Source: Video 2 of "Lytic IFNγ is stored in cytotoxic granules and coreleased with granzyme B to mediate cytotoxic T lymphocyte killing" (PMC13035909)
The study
The authors ask where mouse and human cytotoxic T lymphocytes (CTLs) keep the cytokine IFNγ, and where and how they release it, compared with the cytotoxic granule protein granzyme B (GzmB).

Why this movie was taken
It belongs to the secretion experiments in human cells. A day 5 human effector CTL, from donor blood CD8⁺ T cells, expresses IFNγ-mNeonGreen (cyan) and GzmB-mCherry (magenta); overlap looks white to pale violet. The cell is placed on a coverslip coated with anti-CD3 antibody, which stands in for a target cell and induces a synapse; by the methods, buffer with 10 mM calcium is perfused to stimulate granule secretion. Live TIRF microscopy shows only fluorescence close to the coverslip, that is, at the synapse. Single merged panel, 500 frames, no printed clock. The supplement says 5 Hz acquisition, the methods and figure legend say 10 Hz, so real duration is uncertain. Scale bar 2 µm.

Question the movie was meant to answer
How do IFNγ-labelled and GzmB-labelled vesicles behave at the synapse, and is either cargo released there?

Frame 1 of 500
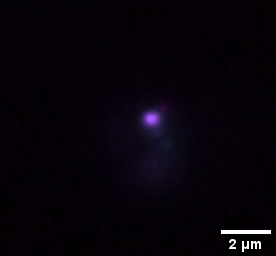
A cytotoxic T lymphocyte kills by bringing lytic granules, acidic lysosome-related organelles packed with granzyme B and perforin, to the synapse with its target. In CTLs generally, T-cell receptor signalling polarises the centrosome and granules toward the contact, and calcium entry then drives SNARE-mediated fusion. IFNγ, a cytokine that also acts on distant cells, is commonly thought to leave through the constitutive route from the Golgi, without long storage. Here anti-CD3 replaces the target and calcium perfusion promotes fusion, testing whether IFNγ shares the granule's store and exit. A fusing vesicle should lose its soluble cargo abruptly, perhaps with a brief spreading cloud, whereas one that merely moves inward should fade without spreading.

At the start, the cell holds one prominent compartment within reach of the evanescent field, and it carries both GzmB-mCherry and IFNγ-mNeonGreen. That suggests a shared store, although two vesicles closer than the resolution limit would look the same, and its apparent width of about 0.6 µm fits either a single granule or a tight pair. A much weaker, GzmB-dominated spot lies beside it, and faint IFNγ haze nearby is probably cargo deeper in the cell. One frame cannot show whether the bright compartment is docked, and nothing yet indicates release.

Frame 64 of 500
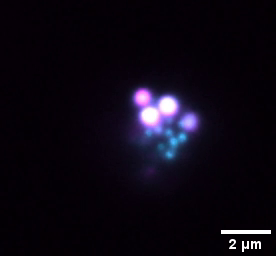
The T cell is delivering its secretory vesicles to the synaptic membrane, and they fall into two classes. The first dual-cargo compartment brightens almost in place, as expected of a granule sinking deeper into the evanescent field. A second becomes equally bright beside it by frame 38, and two more granules with differing GzmB:IFNγ balance follow. From about frame 15, smaller IFNγ puncta with little or no detectable GzmB emerge where there was only haze, supporting the idea that it was cargo deeper in the cell. They are perhaps post-Golgi or recycling vesicles.

One small granule has probably already fused. This GzmB-dominated body, pressed against the second granule, gains IFNγ signal until frame 39, then empties of GzmB by 40. A faint cloud spreads around it, strongest for IFNγ at 39 and for GzmB at 40, and is mostly gone by 41. A granule simply moving inward would not shed such a cloud.

All gather within about 3 µm, consistent with microtubule transport toward a centrosome docked near the synapse. The membrane settling closer to the glass could contribute, but the staggered arrivals argue against that alone. The four larger granules stay full and mostly hold position, perhaps tethered.

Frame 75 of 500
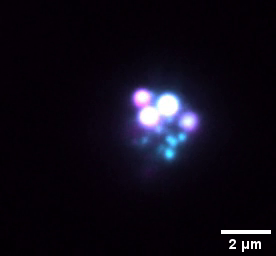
One dual-cargo granule, the bright one between the GzmB-rich granule and the paler mixed one, has probably begun to open to the outside. Its IFNγ-mNeonGreen signal rises late and fast: it is steady until about frame 70, gains an IFNγ-dominated rim by 73, and by 75 is surrounded by a strong IFNγ halo. mNeonGreen loses fluorescence in acid (pKa about 5.7, PMC6508812) whereas mCherry is nearly pH-insensitive, and pH-sensitive cargo tags flash at fusion before they leave (PMC4474633). Proton escape through a fusion pore would therefore brighten IFNγ preferentially. The core is saturated, but at the granule's edge GzmB rises too, roughly 1.7-fold against 2.4-fold for IFNγ. Descent, or flattening onto the membrane, therefore probably adds to the rise without explaining the IFNγ bias. Emptying has not occurred.

The small IFNγ carriers keep shifting and mostly brighten gradually, consistent with closer approach. One beside the other bright granule disappears within a single frame, between 67 and 68, without a visible burst, so movement away is as likely as release.

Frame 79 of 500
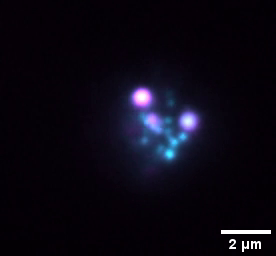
Two dual-cargo granules have fused with the synaptic membrane and released both IFNγ and GzmB, confirming the pore opening inferred earlier. The haloed granule loses its IFNγ by frame 76 while GzmB remains, then loses GzmB by 77. The neighbouring bright granule is still full at 76 and nearly empty at 77. IFNγ spreads beside them first, followed by a mixed IFNγ–GzmB cloud that largely disperses by 79. Granules simply moving inward would not shed such clouds. The cloud's uneven shape and streaks suggest diffusion through the narrow cleft between membrane and glass.

GzmB may leave later because it binds the serglycin matrix, though sequential imaging of the two labels could create the same lag. Near-synchronous emptying suggests a shared calcium trigger or granule-to-granule fusion.

The GzmB-rich and paler granules stay intact, as do most IFNγ-only carriers, so fusion is selective. A small mixed body remains at the second site, either residual cargo or a previously hidden compartment.

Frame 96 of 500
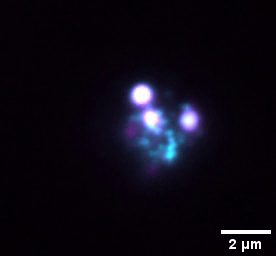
The GzmB-rich granule that was spared at 76–77 has probably now opened a fusion pore. Its IFNγ-mNeonGreen shows no net rise until about frame 93, then climbs quickly to 96, turning the whole granule and its rim strongly dual-labelled without displacement. This repeats the IFNγ-biased brightening that preceded the earlier release, as expected if its acidic lumen is neutralised while cargo is still inside, although its saturated GzmB core would hide a matching rise. A smaller rise in nearby structures means a shared shift toward the glass may contribute. No cargo cloud has left it yet.

Meanwhile the T cell restocks the site it just emptied. The small mixed body there gains both labels rapidly, GzmB within a few frames and IFNγ by about 87, so it is better explained as an intact granule moving in than as residual cargo. A faint GzmB-dominated spot beside it also strengthens, probably another granule approaching.

The IFNγ-only carriers draw into a tighter column, and a new one appears against the paler granule. They show no clear release, suggesting a separate, mobile pool.

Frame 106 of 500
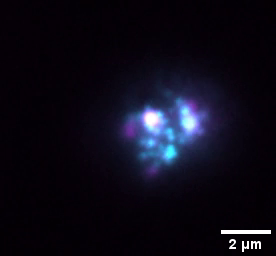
The T cell has completed another granule fusion and has begun one more, each releasing both cargoes. The GzmB-rich granule, whose pore opening was inferred at frame 96, has lost most of its IFNγ by 97 while its GzmB remains, as a strong IFNγ-led cloud spreads beside it. By 98 the granule is gone, leaving a mixed IFNγ–GzmB cloud that nearly clears by 99–100. IFNγ has therefore again brightened before release and left about one frame ahead of GzmB. Matrix binding of GzmB would explain that order, but so would imaging IFNγ after GzmB within each frame.

The paler granule stays compact until 105. Its IFNγ brightens slightly at 104–105 while its GzmB slips, and at 106 it is irregular and IFNγ-dominated within a spreading mixed haze, so it is caught mid-release. The remaining IFNγ could be dequenched cargo still leaving or adjacent small carriers now exposed, so it does not show GzmB leaving first.

The granule that restocked the emptied site stays bright beside these fusions, so calcium and proximity alone do not determine fusion; local docking or priming probably matters. A GzmB-dominated body strengthens beside the paler granule from 99 to 106, suggesting continued delivery. The IFNγ-only carriers rearrange without clear release.

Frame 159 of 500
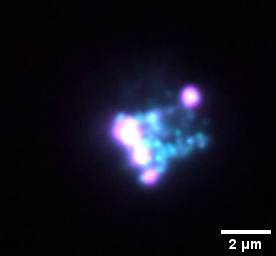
The T cell is reloading the synapse with lytic granules while continuing to release them. The paler granule finishes emptying by about 110, leaving only small IFNγ carriers around its place. The granule that had restocked the emptied site is captured fusing. From about 152 to 158 its IFNγ brightens and spreads into a broad rim without displacement, and at 159 it collapses as a faint mixed haze spreads over the cell's adjacent edge, nearly clearing by 162. IFNγ brightening therefore precedes this release too, over several frames, as expected of a pore that neutralises the lumen before it widens. Small IFNγ structures remain at the site.

At least four replacements arrive around the cluster's edge. Most appear GzmB-dominated, then gain IFNγ over tens of frames almost in place, as expected of dual-cargo granules descending. Acid quenching of mNeonGreen and, probably, deeper penetration of mCherry's longer excitation wavelength would make GzmB visible first. Slow IFNγ brightening alone therefore does not indicate a fusion pore.

The IFNγ-only carriers spread into a branching network without clear release, consistent with tubulovesicular traffic.

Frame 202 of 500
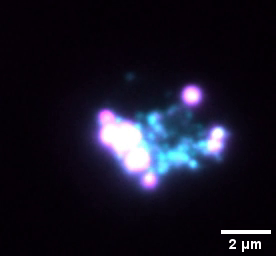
The T cell is now in a loading phase: dual-cargo granules accumulate at the synapse faster than they leave, and no granule visibly empties. The haze left at 159 clears by 166 while the remaining granules stay put, strengthening the inference that it was cargo released by the lost granule.

The main cluster gains granules along its outer edge, including a GzmB-dominated one that emerges by 181. At the far end of the IFNγ-carrier branch, a dual-cargo granule appears faintly at 188, is bright by 195, and has a second beside it by 202. Carriers and granules may share microtubule tracks there, though descent from above would look similar. These newcomers show IFNγ early, perhaps because carriers overlap them or their lumens are less acidic.

The isolated granule barely moves or changes, so it is probably tethered but not yet triggered. IFNγ-only carriers crowd into brighter clumps without a cloud, so their release remains undemonstrated.

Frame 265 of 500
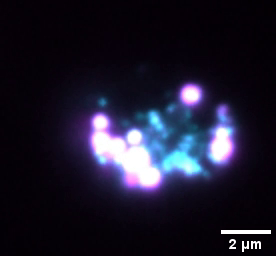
The T cell releases one more dual-cargo granule, then returns to loading. A granule on the inner side of the main cluster gains a brighter IFNγ rim at 206–208. At 209 it has lost IFNγ while GzmB remains, and a faint IFNγ-led cloud spreads over the adjacent synapse; by 210 its GzmB is gone too, and the cloud clears by about 212. The gap it leaves turns the mass into a chain plus one round inner granule, showing that the mass was several granules and that fusion still picks one among touching neighbours.

The granule at the chain's end gains both labels, especially IFNγ, between 213 and 223, yet remains full at 265, so even fairly quick IFNγ brightening does not by itself predict emptying. A GzmB-dominated neighbour appears beside it and persists, while another beside the chain peaks at 230 and fades by about 250 without a cloud, probably retreating. The far pair also enlarges.

An isolated IFNγ punctum beyond the chain, with little GzmB, vanishes in place at 231–232 as a very faint haze with no GzmB counterpart appears around it for about one frame. This may be a small carrier releasing IFNγ. The other IFNγ-only carriers condense between the granule groups without clear release.

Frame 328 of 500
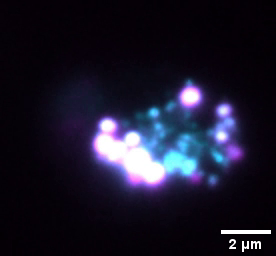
The T cell is still holding its store, and it now also withdraws a granule unspent. The larger far granule weakens slowly from about 300, then dims quickly between 317 and 326 while shifting outward by roughly 0.4 µm, leaving a faint GzmB-dominated body by 328. This reverses the order seen during arrivals, so it is probably rising out of the evanescent field, perhaps carried by a microtubule motor, although saturated GzmB hides whether IFNγ truly fell first. Leakage through a pore is less likely, since no cloud appears and GzmB fades too. IFNγ-only carriers beside it stay visible, arguing against local membrane lift-off.

Delivery continues: a small body above that granule gains both labels by 286, a GzmB-dominated spot emerges beneath the IFNγ-carrier clump, and a small mixed one appears by 328. The main chain and isolated granule persist, so residence near the membrane is reversible and does not commit a granule to fusion.

A lone IFNγ punctum outside the chain disappears in place within one frame, between 323 and 324. That abruptness suits fusion or rapid departure, but no local cloud accompanies it. The broad, faint haze nearby was already building beforehand and continues smoothly, so it is probably a deeper compartment and not cargo from the punctum.

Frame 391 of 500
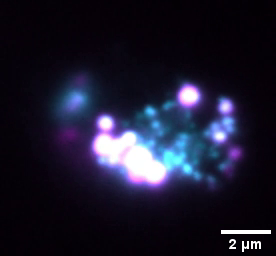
The T cell is probably bringing a second group of secretory compartments to the synapse, about 1.5 µm beyond the main chain. The haze there builds continuously and sharpens into an elongated IFNγ-rich body with a mixed core by 381–391, while GzmB-dominated spots strengthen on either side. Released cargo would disperse, so this is a compartment descending from deeper in the cell. Because several bodies brighten together, the membrane spreading or settling onto the glass there may contribute alongside granule transport.

The existing dual-cargo store remains full, with no visible fusion. The inner granule rejoins the chain by 339–349, and small mixed bodies appear along the chain's outer edge. The IFNγ-only clump gradually loosens and dims, while small carriers line up beyond it, and a bright pair of carriers below the far bodies disappears between 360 and 370. With no evident cloud, redistribution, perhaps along microtubules, or movement inward explains this better than exocytosis, though a small release could escape notice. The GzmB-dominated spot beneath the clump fades by about 370–381, probably retreating.

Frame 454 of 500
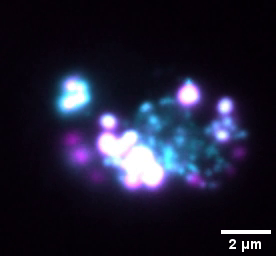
The T cell has brought its second compartment group close to the synaptic membrane, and its store keeps growing without visible release. The hazy body sharpens into at least two dual-cargo cores within an IFNγ-rich surround. The upper core begins GzmB-dominated and the middle gains IFNγ gradually to 443, then the lower part brightens further between about 446 and 456. GzmB climbs there at least as visibly as IFNγ, which is already near saturation, and no cloud appears. This therefore does not resemble the IFNγ-biased brightening that preceded fusion; continued descent, with IFNγ carriers packed around the granules, fits best.

GzmB-dominated spots also appear one after another along the cell margin between this group and the chain, the brightest strengthening from 423. They are probably acidic granules still deep, although local membrane settling could help reveal them. Another beside the IFNγ carriers peaks near 433, then dims and shifts, while the far one fades, probably retreating.

A granule at the chain's outer edge becomes distinct without emptying. The IFNγ-only clump thins further without a burst, again favouring redistribution.

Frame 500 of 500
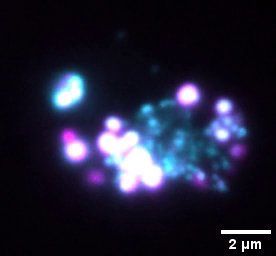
The T cell ends the recording still loading dual-cargo granules, none of which visibly empties here. The brightest marginal GzmB-dominated spot gains GzmB and then IFNγ in nearly the same place, becoming strongly dual-labelled from about 477. This supports the idea that such spots are acidic dual-cargo granules descending, not a GzmB-only class. Its neighbour draws alongside but remains GzmB-dominated, so it is probably deeper. The granule at the chain's outer edge also gains IFNγ by 500. The second group stays IFNγ-rich and compacts, and its upper core dims by 492–500 without a cloud, so rearrangement or retreat is likelier than fusion.

The small IFNγ punctum perched on the isolated granule vanishes within about two frames, 469–471. A very faint haze with no matching GzmB rise appears nearby at 470 only, while the granule beneath stays full. This is possibly a small carrier releasing IFNγ, like the one lost at 231–232.

Across the movie, then, every clear release comes from a granule carrying both cargoes, and all of these occur by frame 210. IFNγ-only carriers give at best two faint candidates, and small, fast events could be missed.

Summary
A cytotoxic T cell brings lytic granules to its synapse, where receptor and calcium signals license SNARE-mediated fusion. TIRF reveals only compartments near that membrane. This cell starts with one prominent dual-cargo granule (frame 1), then delivers more granules, plus small IFNγ carriers with little or no detectable GzmB. Seven granule releases are visible: a small, faint one at 39–40, two together at 76–77, then one each at 97–98, 106–107, 159–160 and 209–210. Several granules gain IFNγ signal preferentially for a few frames beforehand, probably as a fusion pore neutralises the acidic lumen. Replacements arrive meanwhile, often GzmB-dominated at first and gaining IFNγ as they descend. From about 212 to 500 the cell accumulates dual-cargo granules, including a second group beyond the main chain, without further visible granule release, and some probably retreat. The movie spans about 50 s at 10 Hz or 100 s at 5 Hz, so release lasts roughly 17–34 s (39–210), with its main burst (75–106) taking 3–6 s.

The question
The movie answers clearly for dual-cargo granules and only tentatively for IFNγ-only carriers. Both IFNγ and GzmB are released at the synapse from granules carrying both. The best evidence is frames 75–79, where two granules empty and a mixed cloud disperses, followed by 97–99, 106–108, 159–162 and 209–211. IFNγ-only carriers are numerous and mobile, cluster and rearrange. Most never show a burst, but two isolated puncta vanish in place within about two frames (231–232 and 469–471) as a very faint haze without GzmB appears, which may be release. Two others vanish in one frame (68, 324) with no haze. Small, dim or fast release could be missed, and TIRF cannot see release elsewhere on the cell. This is one cell expressing tagged cargoes, so it cannot establish how endogenous IFNγ is divided between the two pools.

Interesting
First, IFNγ-mNeonGreen brightens before most releases and in several leaves about one frame before GzmB; no granule clearly shows the reverse. A narrow pore could neutralise the lumen before expanding, with serglycin retaining GzmB. I am moderately confident about the pore. The lag never clearly exceeds one frame, so imaging IFNγ after GzmB within each frame could create it. In the companion mouse movie, with the labels on different fluorophores, one granule also loses IFNγ a frame before GzmB, which favours a real difference unless the imaging order was swapped too. Simultaneous two-colour imaging with a pH sensor, and serglycin-deficient cells, would test this.

Second, granule release stops while granules accumulate. Other human CTLs released about five granules each, and fusion likewise ended although granules remained at the synapse (PMC4546685). Priming or calcium may become limiting, or fusion-competent granules may be depleted. The pattern is clear here, its cause is not. Calcium imaging with repeated stimulation, and labelled Munc13-4, could separate these.

Third, IFNγ-only carriers form branching arrays around granules. They could be post-Golgi or recycling traffic that supplies granules, or that releases IFNγ in small amounts as the two faint events hint, which is speculative. Rab markers, pulse-release of IFNγ from the ER, a pH-sensitive tag and whole-cell imaging would test it.

